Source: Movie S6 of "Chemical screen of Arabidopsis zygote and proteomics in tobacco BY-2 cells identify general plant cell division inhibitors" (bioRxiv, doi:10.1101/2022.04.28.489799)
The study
The authors test chemical compounds for effects on plant cell division, using Arabidopsis zygotes, tobacco BY-2 cells and other plants, and look for the proteins and division events affected.

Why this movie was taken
It tests one compound, PP2 (known as a Src kinase inhibitor in animals), in the moss Physcomitrium patens. Chloronema cells express a marker for Pp-Kinesin-12IIc, a class II kinesin-12 motor protein, together with a microtubule marker. Frames show green and magenta signals; the text does not say which colour is which marker (probably green kinesin, magenta microtubules, but this is unsure). Frames are labelled by treatment: the first is DMSO (solvent control), the last PP2, so the treatments seem to be shown one after the other, in different cells. Images were taken every 30 s. The printed clock is min:s from anaphase onset (negative = before); it reads -13:00 in the first DMSO frame and 17:30 in the last PP2 frame, and probably restarts between parts. Scale bar 10 µm.

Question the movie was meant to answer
Where are Pp-Kinesin-12IIc and microtubules during cell division in moss, and does this differ between DMSO and PP2?

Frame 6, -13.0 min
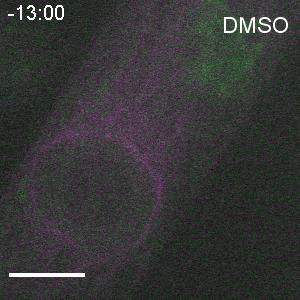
This chloronema cell, part of a moss filament, is about to divide under solvent alone. Its nucleus appears still intact, about 17 µm across, and caged by what is probably the microtubule marker: that signal forms a rim around the nucleus, extends as a haze into the cytoplasm on one side, and is largely excluded from the interior. With anaphase 13 minutes away, this fits prophase, when microtubules gather on the nuclear surface before the envelope breaks down and a spindle forms. No spindle is visible yet.

The other marker, probably Pp-Kinesin-12IIc, shows no clear accumulation on the nucleus or its microtubule cage. The diffuse patch beside the nucleus could be chloroplast autofluorescence rather than motor. From other work, moss protonemal cells usually divide without a preprophase band. After anaphase, two opposed microtubule arrays form the phragmoplast, which guides vesicles to build the cell plate and expands outward to the cell wall. Class II kinesin-12s in other plants concentrate at the phragmoplast midzone, where microtubule plus ends meet, and help to organise it.

The experiment asks whether PP2 changes where this motor goes, or how the microtubules themselves are arranged. This control cell provides the reference sequence.

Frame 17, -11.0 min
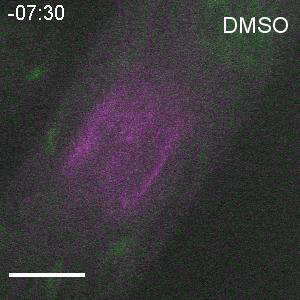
The cell has passed from prophase into prometaphase and is building its spindle. Until -11:30 the nuclear interior holds only half as much microtubule signal as the cytoplasm. It starts to fill at -11:00 and reaches about 80% by -10:30, when haze in the motor channel also enters and the rim weakens to a cap on one side. Nuclear envelope breakdown at about -11:00 to -10:30 is the likeliest reason, since it would let tubulin and other soluble proteins in, although no envelope marker confirms it.

By -8:30 microtubules have gathered into bundles running along the filament axis, and by -7:30 they form a denser, compact spindle with thick bundles on both flanks. The division figure also shifts about 8 µm along the filament between the last nuclear cage and this spindle, while the side walls and a body in a neighbouring cell stay put, so the cell seems to reposition it actively as mitosis begins.

Moss protonemal cells lack centrosomes, so microtubules probably nucleate around the chromatin and on existing microtubules, with motors sorting them into a bipolar array. Pp-Kinesin-12IIc, if the other signal is this motor, shows no enrichment on the spindle. The small peripheral bodies in that channel are probably chloroplasts.

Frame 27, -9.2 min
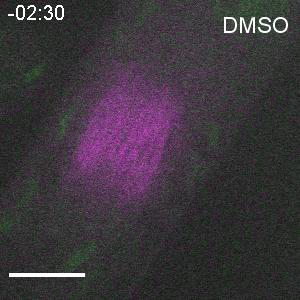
The cell has filled in its spindle and is probably now at or close to metaphase. At -7:30 microtubules were thick mainly along the two flanks. By -6:30 to -5:00 several parallel bundles also ran through the middle, and by -2:30 these have merged into a dense barrel, roughly 11 µm wide, with broad ends instead of sharply focused poles. The strengthening microtubule signal suggests added polymer and tighter bundling, probably by nucleation along existing microtubules and by motors and crosslinkers aligning them; some bundles are likely kinetochore fibres. Most of the filling-in was done by -5:00, and the later change is mainly densification, as expected while chromosomes finish aligning, although no chromosome marker shows this.

The putative Pp-Kinesin-12IIc signal remains unenriched on the spindle, even with abundant microtubules available. If the channel assignment is right, microtubules alone are not enough to concentrate this motor before anaphase; it may need cell-cycle regulation or a phragmoplast-type overlap.

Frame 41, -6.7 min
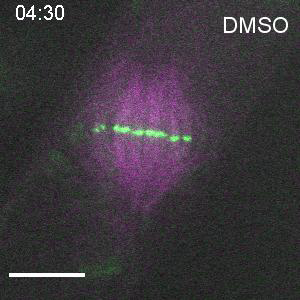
The cell has gone through anaphase and is converting its spindle into a phragmoplast. At 01:00 the microtubule barrel is a little paler across its middle, as expected if kinetochore fibres are shortening toward the poles. By 02:00–02:30 it has lengthened from about 15 to 18–19 µm and narrowed from 11 to 9 µm. Bundles still run through the midzone, probably antiparallel microtubules left between the separating chromosomes. The whole array also turns about 20° away from the filament axis between metaphase and 04:30.

Pp-Kinesin-12IIc starts to build up in the midzone at about 02:00–02:30 and forms a row of separate dots by 03:00, roughly one per bundle. By 04:30 the dots have brightened and partly merged, and the row has widened from about 8 to 13 µm as the microtubule array spreads sideways. This pattern strongly supports the channel assignment.

The motor arrives about two minutes after anaphase onset although microtubules were plentiful before, so it probably needs mitotic-exit dephosphorylation, plus-end overlaps, or both. In Arabidopsis, the crosslinker MAP65-3 reaches the overlaps before the related kinesin-12s and is needed to hold one of them there (PMC6747500). The line probably marks the future cell-plate plane, although no membrane marker shows a plate yet.

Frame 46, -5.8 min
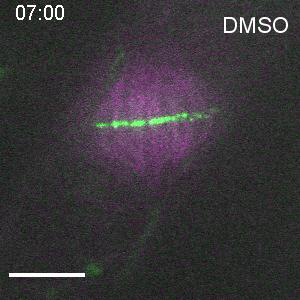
The phragmoplast is widening and consolidating, and the future plate plane is swinging. Pp-Kinesin-12IIc fuses from a gapped row into a nearly continuous line by 05:30–06:00. Faint dots appear just beyond its ends, as expected if new plus-end overlaps form at the margin and recruit motor. Overall the line lengthens from about 13 to 16 µm. By 07:00 it looks slightly thinner and beaded again, which may be midzone compaction or a focus change.

Meanwhile the microtubule array shortens along its axis, from roughly 20 to 16 µm, with its tapered end blunting as leftover spindle-pole microtubules probably disassemble. The motor stays confined to a band about 1.2 µm thick, close to the resolution limit.

The line also turns steadily by about 14°, so the phragmoplast is not yet anchored. The spindle first formed along the filament, so its earlier turn and this one carry the plane from about 25° to 39° away from transverse. That is unusual for an apical cell: more than 84% of wild-type moss plates there lie within 15° of transverse (PMC4171706). This may be a branching or otherwise oblique division. In the same moss study, myosin VIII and actin help steer the phragmoplast, so such forces could be turning it here.

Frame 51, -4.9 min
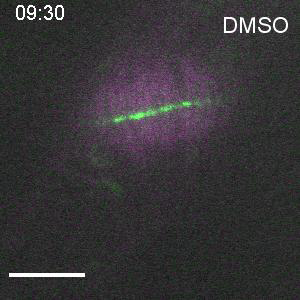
The phragmoplast keeps expanding outward while its two microtubule halves shorten. Pp-Kinesin-12IIc continues to mark the midzone, and with its faint, dotted ends the line now spans about 19 µm, up from 16 µm. This fits new microtubule overlaps forming at the margin and recruiting motor, as in other plant phragmoplasts. The older central part still holds the most motor, so the centre has not cleared to leave a ring, as often happens in later phragmoplasts once plate membrane is in place.

The array shrinks along its axis from about 16 to 13 µm, its ends become blunter, and separate bundles remain visible on both sides. Minus-end trimming or limits on new polymer growth could produce this. Its microtubule signal falls by about a quarter, while the brightest part of the motor line does not dim. The motor is therefore held on a shrinking array, as expected if polymer is lost mainly away from the plus-end overlaps, though bleaching of the microtubule marker could add to the difference.

The plane tilts another 7° or so, in the same direction as before, to about 46° from transverse, so it is probably still not anchored to the cortex.

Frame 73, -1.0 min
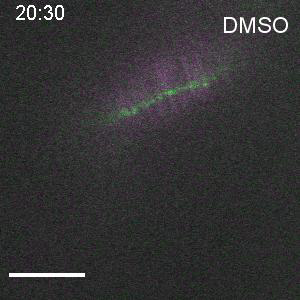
The cell is in late phragmoplast stage, with the microtubule halves running down while Pp-Kinesin-12IIc still holds the midzone. The array keeps shortening along its axis, to about 8 µm at half height, and fades, although short bundles remain on both sides. One half weakens faster, so the two sides are no longer equal. This fits net microtubule loss as plate building nears completion, but bleaching, tilt or a focus change could contribute.

The motor line stays continuous and bright until about 15:00, then drops to about half by 17:00–18:00 and becomes beaded. Fewer plus-end overlaps would leave fewer binding sites, but a focus change could do the same. Thin gaps at 18:30 have mostly filled by 20:30, so the centre is not clearing into a ring in this optical section. With its faint ends the line spans roughly 20–21 µm, so outward growth has slowed.

The plane tilts a further 8° by 17:00, to about 54° from transverse, then holds nearly steady with a slight curve. The phragmoplast has also shifted a few µm along the filament by then. Contact with the cortex could stop the turning, but the visible ends lie 4–6 µm short of where the side walls were last seen. Anchoring is therefore not shown here; the ends may meet the wall outside this section.

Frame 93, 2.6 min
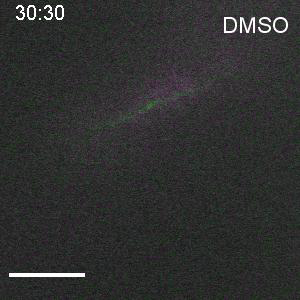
The control cell is dismantling its phragmoplast, as expected once cell-plate building is largely finished. Pp-Kinesin-12IIc does not decline steadily: it re-forms a brighter, nearly continuous line from 21:30 to 25:30 while the microtubule halves thin, then fades from about 26:00. By 30:30 only a short central patch stands out on a faint line. The recovery means that its dimmer, beaded look just before was not lasting motor loss; a focus change or reversible unbinding could explain it.

The motor's persistence on a weakening array suggests that short plus-end overlaps outlast most of the polymer, or that something at the plate helps hold it. The remaining microtubule signal is about one and a half times stronger on one side of the midzone throughout, so the halves may disassemble unevenly, though tilt could contribute.

The line stays about 20–21 µm long with its tilt unchanged, so turning and visible expansion have stopped. That would fit an anchored plate, but the side walls are no longer visible, so contact cannot be checked. Motor surviving centrally argues against centre-first clearance in this optical section.

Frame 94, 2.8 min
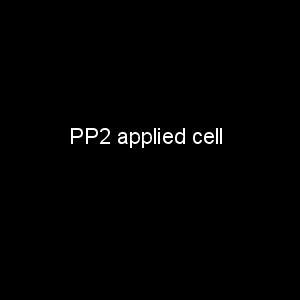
The control cell's record ends here and a title card introduces a different, PP2-treated cell, so the vanishing signal is a cut and not a final loss of motor or microtubules. Faint central Pp-Kinesin-12IIc remained at 30:30, so its complete release was not shown.

The control leaves clear benchmarks: no motor enrichment on the spindle, motor build-up from about 02:00–02:30 with midzone dots by 03:00, a thin near-continuous line by about 06:00, and growth to about 20 µm as the microtubule halves shorten. If PP2 blocks motor recruitment, microtubules should form a phragmoplast with a weak, late or missing motor line. If it blocks only focusing, motor should join the microtubules on time but stay spread along them. If it disrupts microtubule organisation first, both markers should be abnormal together.

Plants lack clear Src-family kinases, so PP2's target here is probably something else. With one cell per treatment, small timing or tilt differences could be ordinary cell-to-cell variation, and this control is itself unusually oblique.

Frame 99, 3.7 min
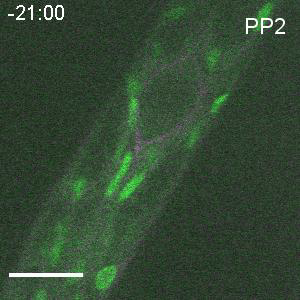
The PP2-treated cell is probably in prophase, with microtubules gathering around a nucleus that still seems intact. The microtubule marker outlines a dark space of roughly 9 by 15 µm and is largely excluded from it. A vacuole could also look dark, but the division expected here favours a nucleus. Microtubules converge at one end and continue as a strand between two chloroplasts, so the outline tapers along the filament instead of being rounded as in the control. These strands probably help position the nucleus, and their pull may shape it.

Pp-Kinesin-12IIc shows no enrichment on this cage, as in the control. The bright lens- and rod-shaped bodies in its channel, about 3–6 µm long, are almost certainly chloroplasts, probably autofluorescent.

The cage looks faint, but the raised background suggests different display scaling, so I would not infer microtubule loss. Anaphase is still 21 minutes away, so PP2 evidently does not prevent mitosis here. When the nuclear envelope breaks down will show whether spindle assembly is prolonged.

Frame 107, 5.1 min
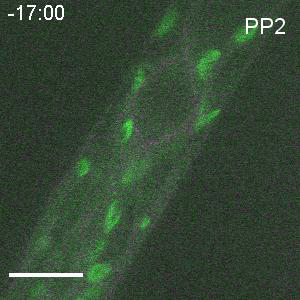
The PP2-treated cell stays in what is probably prophase. The microtubule marker still outlines a dark nuclear interior at -17:00, with no influx of haze like the one that suggested envelope breakdown in the control around -11:00 to -10:30. No bundles or spindle have formed. This is not yet evidence of delay, because the control record began only at -13:00.

The microtubule cage is being remodelled modestly. Its sharply tapered end becomes blunter, giving an oval outline by -19:00 and a more angular one by -17:00, while the strand beyond it becomes hard to trace. Weaker or shifting pull from cytoplasmic microtubules could do this, but so could focus drift, and the rim's faintness makes polymer loss uncertain.

The chloroplasts rearrange much faster: the pair flanking that strand disperses within about two minutes, and others change place around the nucleus. In other moss work, both actin and microtubules move chloroplasts, so cytoplasmic transport probably continues under PP2. Pp-Kinesin-12IIc remains unenriched on the cage.

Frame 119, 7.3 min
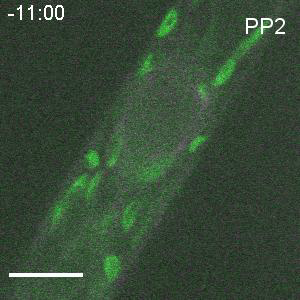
The PP2-treated cell has probably just broken down its nuclear envelope and entered prometaphase. Until -11:30 the microtubule cage still surrounds a dark interior. At -11:00 haze fills that space within one 30 s frame and the rim blurs, with short stretches persisting mainly along one flank, much like the cap left in the control. Signal in the Pp-Kinesin-12IIc channel enters at the same moment, rising by more than half, though nothing concentrates there. Free tubulin and soluble motor passing a failed barrier would explain both together, although a focus shift could contribute. No spindle bundles have formed yet.

The control showed this step around -11:00 to -10:30, so envelope breakdown comes about 11 minutes before anaphase in both cells. The earlier part of this record is therefore prophase, and says nothing about a slower spindle stage.

Before that, the nucleus rounded up from its angular, tapered outline to roughly 10 by 12 µm by -14:00, probably as cytoplasmic microtubule pull eased, and it slipped 1–2 µm along the filament. Chloroplasts keep moving past the nucleus.

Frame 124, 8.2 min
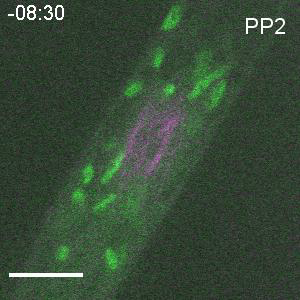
The PP2-treated cell is building its spindle, moving through prometaphase. Microtubules first reappear around -10:00 as two faint tracks flanking the former nuclear space. Those flanks strengthen and draw together, from roughly 10 µm apart at the earlier cage to about 4–5 µm by -9:00. By -8:30 they are distinct bundles about 8–9 µm long, lying roughly along the filament, with finer strands between them. This supports envelope breakdown near -11:00. Microtubules probably nucleate around the chromatin and on one another while motors and crosslinkers pull them together, although some narrowing could be a change of optical section.

The new spindle lies about 4 µm further along the filament than the nucleus did, while the side walls barely move. The control's division figure also shifted along the filament at this stage, so repositioning seems to continue under PP2, though sample drift along the filament is harder to exclude.

One flank is thicker, but the control spindle also filled in from its flanks, with bundles at about -8:30. PP2 therefore causes no obvious delay or failure in early spindle assembly here. Pp-Kinesin-12IIc remains unenriched on the new bundles, as in the control. Chloroplasts still shift around the spindle.

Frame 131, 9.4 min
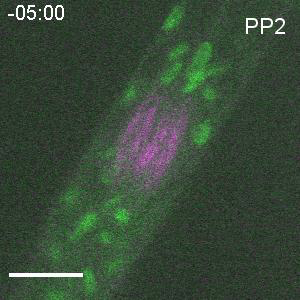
The PP2-treated cell is filling in its spindle, moving through later prometaphase toward metaphase. At -08:00 two flanking microtubule bundles still dominate. By -07:30 to -07:00 a short bundle strengthens between them, and by -06:00 several parallel bundles form a broad-ended barrel. Up to -05:00 the change is mostly thickening, with the array now roughly 7.5 µm wide and 11 µm long. Microtubules probably branch from existing ones and are bundled by crosslinkers. The brightest inner bundle is short and closer to one pole, so it could be a kinetochore fibre, but no chromosome marker shows this.

The control's middle filled in at about -06:30 to -05:00, so PP2 causes no obvious delay here. This spindle is slimmer than the control's 11 µm, but so is its filament, about 14 µm wide against 22 µm. Each spindle fills roughly half its cell's width, so the difference is probably cell size and not a PP2 effect.

Pp-Kinesin-12IIc remains unenriched on the spindle, as in the control. Chloroplasts keep moving around the barrel but stay out of it, perhaps because its dense bundles exclude them.

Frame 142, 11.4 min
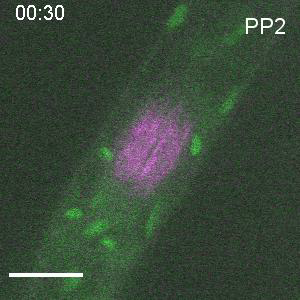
The PP2-treated cell completes its metaphase spindle and, by the printed clock, has just entered anaphase. Until about -02:00 several parallel microtubule bundles stand apart, with paler gaps between them. From -01:30 the gaps fill with diffuse signal, and by 00:30 the barrel is denser and more even, with microtubule signal about a fifth higher than at -05:00. Its size hardly changes, at roughly 7.5–8 by 11 µm, and it lies along the filament. This probably reflects added short microtubules between the kinetochore fibres, although a shift in focus could blur the bundles too.

Chromosome separation is not visible. Without a chromosome marker, and with no clear midzone thinning or elongation yet, anaphase rests on the authors' clock. The control showed only a slight equatorial paling at 01:00, so this is no sign of a defect. PP2 has not blocked spindle assembly.

Pp-Kinesin-12IIc remains unenriched, as expected before the control's recruitment from about 02:00–02:30; the real test comes next. The chloroplasts clustered beyond one pole disperse, so organelle movement, or drift out of focus, continues.

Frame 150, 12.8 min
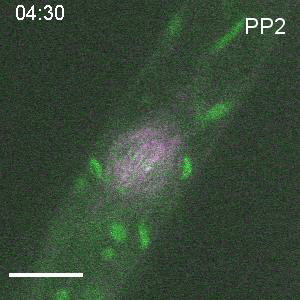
The PP2-treated cell goes through anaphase and recruits Pp-Kinesin-12IIc to its microtubules on the control's schedule, but does not focus it at a midzone. Between 00:30 and 02:00–02:30 the barrel narrows and lengthens by about 3 µm, from 11 to 14 µm, much as the control spindle did, so spindle elongation still works under PP2. By 04:30 the array is shorter and broader again, resembling an early phragmoplast.

Motor on the array rises from about 01:30–02:00 and keeps climbing to 04:30 while microtubule signal falls slightly, so this is real binding and not spill-over between channels. It runs as streaks along the central bundles, with one small bright patch at 04:30. Its spread along the array is about 9 µm, as wide as the microtubules themselves, where the control's motor lay in a row of dots only about 1.2 µm thick.

Mitotic-exit licensing of the motor therefore probably survives, while capture at plus-end overlaps fails or the overlaps are poorly aligned. In Arabidopsis, holding a related kinesin-12 at the midzone needs MAP65-3 (PMC6747500), so crosslinking is one possible weak point. The microtubules dim only modestly and still form bundles. Delayed focusing remains possible.

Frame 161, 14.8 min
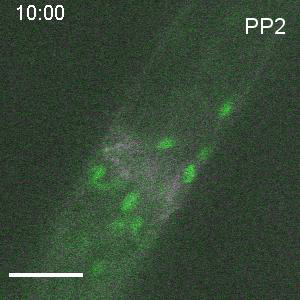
The PP2-treated cell spreads its phragmoplast-like microtubule array toward the side walls, but never focuses Pp-Kinesin-12IIc into a midzone line, and the array then falls apart. The motor level stays on a plateau from 04:30 to 07:30. At 06:00–07:00 it is clearest as short streaks along adjacent central bundles, roughly side by side across the array. Even then it is spread over 6.5–7 µm, the same as the microtubules, against about 1.2 µm in the control. It therefore still binds microtubules, but plus-end overlaps are probably long, scattered or poorly aligned. By 09:00 the streaks have become diffuse, which weakens simple delay as the explanation.

From 08:00 the array widens obliquely from about 11 to 13 µm, nearly the full 14 µm of the filament, and by 10:00 its microtubule signal has halved. Faint microtubules then persist mainly near the side walls, and a chloroplast lies at the edge of the thinning centre. This could be outward growth with a clearing centre, as in a late phragmoplast, or old bundles splaying apart. The control still had a thin motor line and two dense halves at this time. Bleaching or focus may contribute to the fading, although chloroplasts remain sharp. No membrane marker shows whether a plate formed.

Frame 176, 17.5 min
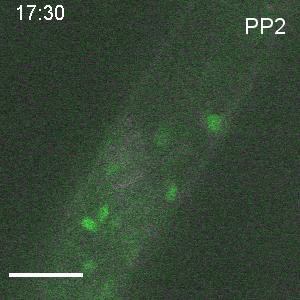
The PP2-treated cell loses the rest of its phragmoplast-like array without ever forming a Pp-Kinesin-12IIc line. Disassembly is lopsided. The microtubule cluster near one side wall fades by about 12:30, while the opposite one is still a compact, streaky patch at 11:00–12:30, then dims through 14:00 and is almost gone by 15:00–16:00. The array may therefore have split into unstable clusters instead of expanding in order. The motor shows at most a small spot in the surviving patch at 11:00.

The control still had a motor line and paired microtubule halves at this stage, so delay now looks unlikely within this record. PP2 probably impairs phragmoplast midzone organisation, although bleaching or focus may exaggerate the loss, and one cell cannot show whether motor or microtubules fail first. A faint 4 µm arc at 17:30 might be microtubules near a daughter nucleus.

Chloroplasts keep moving. No membrane marker shows whether a plate formed here. In the study's companion moss movie, however, a PP2-treated filament separates two histone-marked nuclei, loses its microtubule array without leaving a wall, and its nuclei later come back together. Cytokinesis failure is therefore the likely outcome in this cell too.

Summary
A dividing moss cell first builds a spindle to separate chromosomes, then turns the leftover microtubules into a phragmoplast, which guides cell-plate assembly. In the DMSO cell, microtubules caged the nucleus at -13:00. The envelope probably broke down at about -11:00 to -10:30, the division figure shifted about 8 µm along the filament, and a dense spindle had formed by -02:30. Pp-Kinesin-12IIc (channel inferred from its behaviour) stayed off the spindle, built up in the midzone from about 02:00–02:30, formed dots by 03:00 and a line by about 06:00. That line grew to about 20 µm while the microtubule halves shortened, then faded mostly after 26:00, with a central remnant at 30:30.

The PP2 cell passed through probable prophase, envelope breakdown (about -11:00) and spindle assembly on the same schedule, and its spindle elongated by 02:00–02:30. Motor joined the microtubules at about the same time as in the control, but stayed as streaks along them (04:00–07:00), becoming diffuse by 09:00. The phragmoplast-like array spread, faded unevenly and was almost gone by 15:00–16:00. Chloroplasts kept moving throughout.

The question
Largely answered for these two cells. Under DMSO, microtubules move from nuclear cage to spindle to two-sided phragmoplast, and Pp-Kinesin-12IIc concentrates in a band about 1.2 µm thick at its midzone after anaphase; 03:00–07:00 shows this best. Under PP2, the spindle looks broadly normal (-05:00), and its smaller width matches a narrower filament (14 against 22 µm). The motor never forms a midzone line: it is spread over 6.5–9.5 µm of the array (04:00–07:30), and the microtubules disperse early (10:00–17:30).

The movie does not show whether PP2 acts first on motor or microtubules. It has no membrane marker, but a companion moss movie shows a PP2-treated filament whose separated nuclei gain no wall between them and later meet again, so cytokinesis probably fails. There is one cell per treatment, display scaling differs, the control division is unusually oblique, and expression level, focus and bleaching could contribute.

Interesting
1. In both cells the motor joined the microtubules about two minutes after anaphase onset, although spindle microtubules were plentiful before. Mitotic exit probably licenses binding, and PP2 seems to leave that step intact. The shared timing is fairly certain, its cause a guess. Test: image motor with MAP65 at higher speed, and mutate candidate phosphosites.

2. The DMSO phragmoplast line turned about 30° between 04:30 and 17:00, continuing a turn that began in the spindle, and ended about 54° from transverse. More than 84% of wild-type apical plates lie within 15° of transverse (PMC4171706). Rotation is fairly certain; anchoring is unproven, because the visible ends stopped 4–6 µm short of where the walls were last seen. Test: label membrane and actin, image in three dimensions, disrupt actin, and measure many cells, including branch cells.

3. The PP2 cell's motor lay along microtubules instead of at a line, so binding and midzone focusing may be separable. In Arabidopsis, the crosslinker MAP65-3 is needed to hold a related kinesin-12 at the midzone (PMC6747500). I am confident in the spread and unsure of the mechanism. Test: image microtubule plus ends and MAP65, add PP2 after midzone formation, and compare a Pp-Kinesin-12II mutant to see whether microtubule collapse follows motor loss.

